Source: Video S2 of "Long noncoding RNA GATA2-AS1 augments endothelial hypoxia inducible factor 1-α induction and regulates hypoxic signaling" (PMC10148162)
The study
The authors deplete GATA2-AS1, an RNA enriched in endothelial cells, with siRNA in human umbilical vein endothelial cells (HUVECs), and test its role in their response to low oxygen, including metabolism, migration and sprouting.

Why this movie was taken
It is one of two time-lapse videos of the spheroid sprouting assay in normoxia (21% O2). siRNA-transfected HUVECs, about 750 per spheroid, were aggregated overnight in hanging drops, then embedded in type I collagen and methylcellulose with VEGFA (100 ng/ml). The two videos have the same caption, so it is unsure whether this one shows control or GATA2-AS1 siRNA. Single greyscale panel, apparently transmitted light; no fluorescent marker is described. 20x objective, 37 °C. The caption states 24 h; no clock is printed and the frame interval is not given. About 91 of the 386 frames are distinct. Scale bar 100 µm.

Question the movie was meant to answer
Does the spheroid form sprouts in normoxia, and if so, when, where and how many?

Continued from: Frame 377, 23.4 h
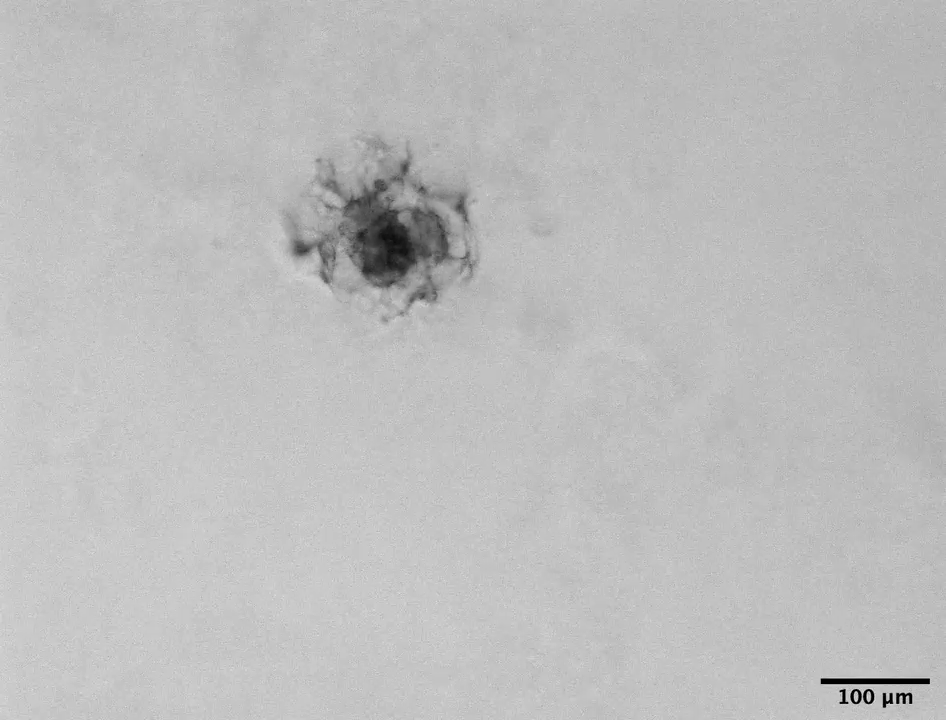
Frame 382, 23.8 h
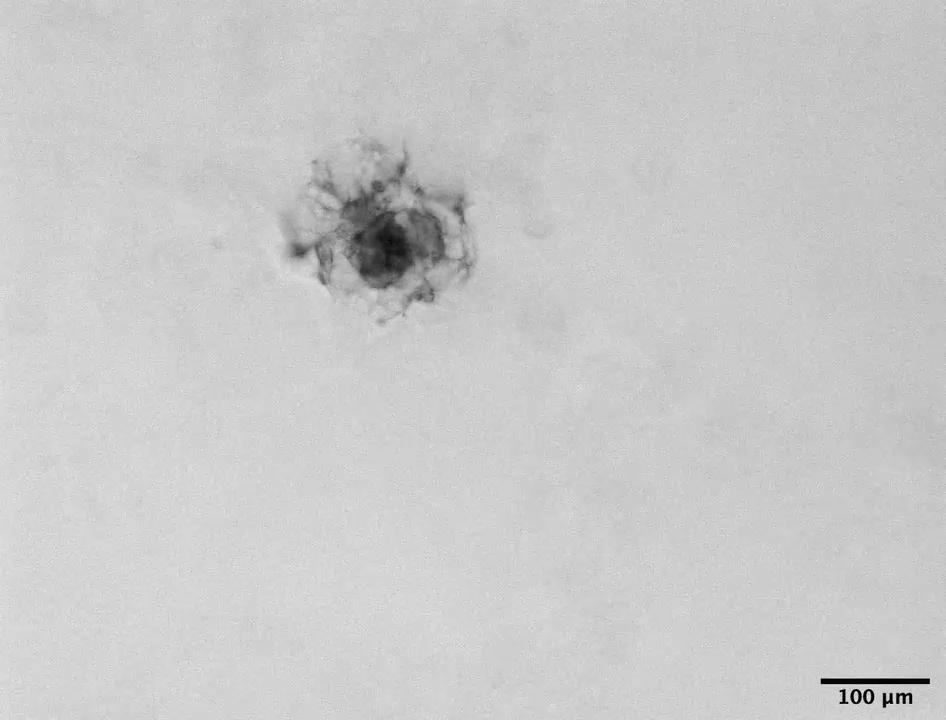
The spheroid is holding the same short outgrowths at the end of the movie, without forming a clear multicellular sprout. The lower cell keeps the knobbed process it extended by 23.4 h. Its shaft now looks thinner and the tip gains at most a few micrometres, so this process has persisted rather than kept advancing, probably held by adhesion to collagen.

On the flank with the aligned cells, fine strands still cross the pale gap between the arch and the core. They suggest that these rim cells remain tethered to the spheroid, though overlapping processes could look alike. On the opposite flank, a thin link between the branched spindle and the core is now easier to follow, which favours a cell that kept a tether over one that detached; sharper focus may explain why it shows now. The distant bodies shift only a few micrometres relative to the spheroid, too little to show active traction over this interval.

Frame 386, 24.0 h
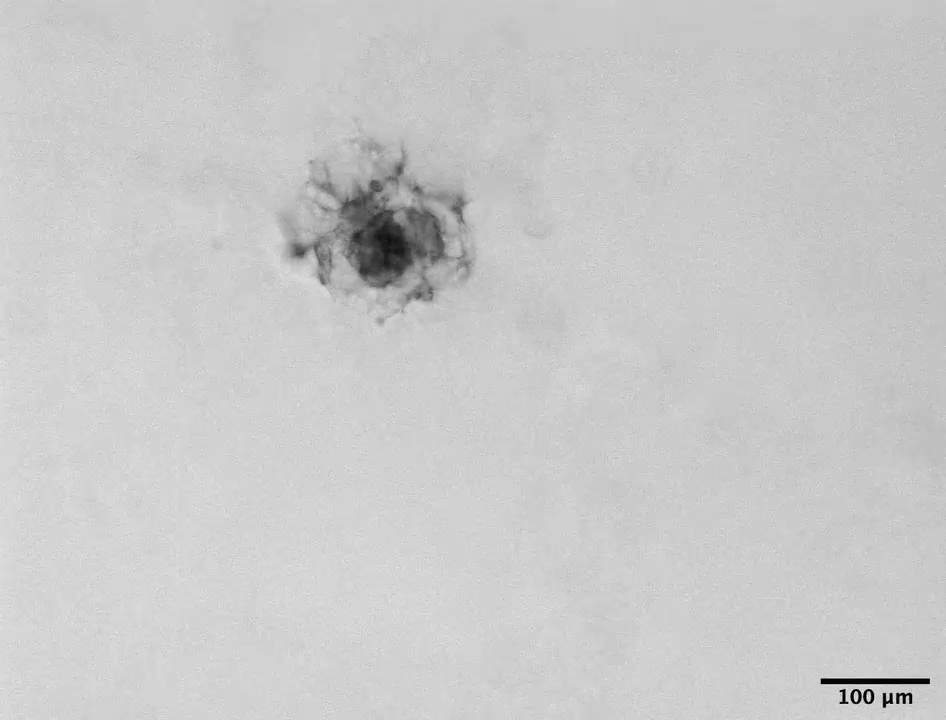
The spheroid ends the movie holding its existing outgrowths, with no collective sprout and no new process in this last step. The hair-thin process beyond the crown on the upper flank was already there at 23.4 h and its tip has not measurably moved since, so it is a persistent filopodium-like protrusion rather than a new extension. The lower knobbed process, the branched spindle and the arch of aligned cells also keep their lengths, so they are probably held by adhesion to collagen.

Over 24 h, surface cells began invading at about 4 h and spread around nearly the whole edge. The area they cover, dense core included, more than doubles, from about 8,500 to 19,400 µm², and the overall span grows from roughly 100–125 to 160–190 µm. They form several short, branched outgrowths, too overlapped to count reliably. This fits cells that spread and probe under VEGFA but do not build follower-filled sprouts. One spheroid with unknown siRNA cannot show whether GATA2-AS1 matters for this.

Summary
HUVECs in the spheroid start as a compact aggregate bound by cell–cell junctions. In other sprouting assays, VEGFA induces surface cells to become tip cells that grip and degrade collagen, while Notch signalling keeps neighbours as followers. None of these molecules is visible here. Until about 4 h no convincing process leaves the spheroid. From 4.0–4.5 h, surface cells on the upper flank spread into the gel, and by 6.7 h processes arise on more than one side. Around 8–13 h some processes retract while others thicken and persist without lengthening, and by 13 h most of the rim bears spikes. From about 14 h, rim cells broaden, branch and appear to link sideways. The longest span then grows by only a few per cent, and the best early process ends with its knob slightly nearer the core. Over 24 h the covered area rises from about 8,500 to 19,400 µm² and the span from 100–125 to 160–190 µm. The darkest core shrinks modestly, mostly before 10 h, by an amount that depends on how dark it is required to be. Cells have probably spread out of the aggregate, though focus contributes. No clear follower-filled sprout forms.

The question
The movie answers partly. The spheroid does form invasive outgrowths in normoxia: none is convincing at 3.4 h, when the loose fibre mimics one, and several are clear by 6.7 h. They begin on the upper flank and surround most of the rim by 13.0 h. At 22.6 and 24.0 h they are short, branched and overlapping. Two or three processes stand out at 13.0 h among many fine spikes, but a reliable sprout count is not possible. A multicellular sprout cannot be excluded, because cell boundaries and nuclei are unlabelled and one focal plane hides depth. In the companion normoxia video, processes are already clear by 1.8 h and broad outgrowths by 6.7 h, but it holds several aggregates that come together and its siRNA is equally unstated. With one spheroid and unknown siRNA, this movie cannot show an effect of GATA2-AS1.

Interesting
First, matter in the gel approaches the spheroid from several sides. A fibre and a loose fragment close in by about 80–110 µm, mostly before protrusions are visible; the fragment joins the rim by about 5 h. A distant body halves its distance over 20 h, no faster when protrusions begin. Gel settling or drift probably dominates early, and rim-cell traction may add to it later, as when a process seems to capture a second fragment near 14 h. In another collagen model, pulling at sprout protrusions displaced the matrix by only 1–6 µm (PMC6946139), far less than here. In the companion video, by contrast, two aggregates converge mainly after protrusions appear. Confidence in the approach is high, in traction low to moderate. Embedded beads, cell-free gels and the myosin inhibitor blebbistatin would separate these.

Second, outgrowths branch and arch sideways instead of lengthening, and the zone they cover fills in. Cells may be spreading individually, with weak leader–follower coordination, or may be making early links that precede sprouts. Confidence is moderate for the pattern, low for the cause. Mosaic membrane and nuclear labels, VE-cadherin imaging, Notch inhibition and longer recording would test it.

Third, a spindle-shaped cell pulls partly away by about 11.5 h, then elongates, branches and later shows a thin link to the core. Grey material at its upper end makes a persistent tether more likely than detachment and reconnection. Confidence is low. Confocal stacks of sparsely labelled cells would decide, and comparing known siRNAs would show whether such cells depend on GATA2-AS1.

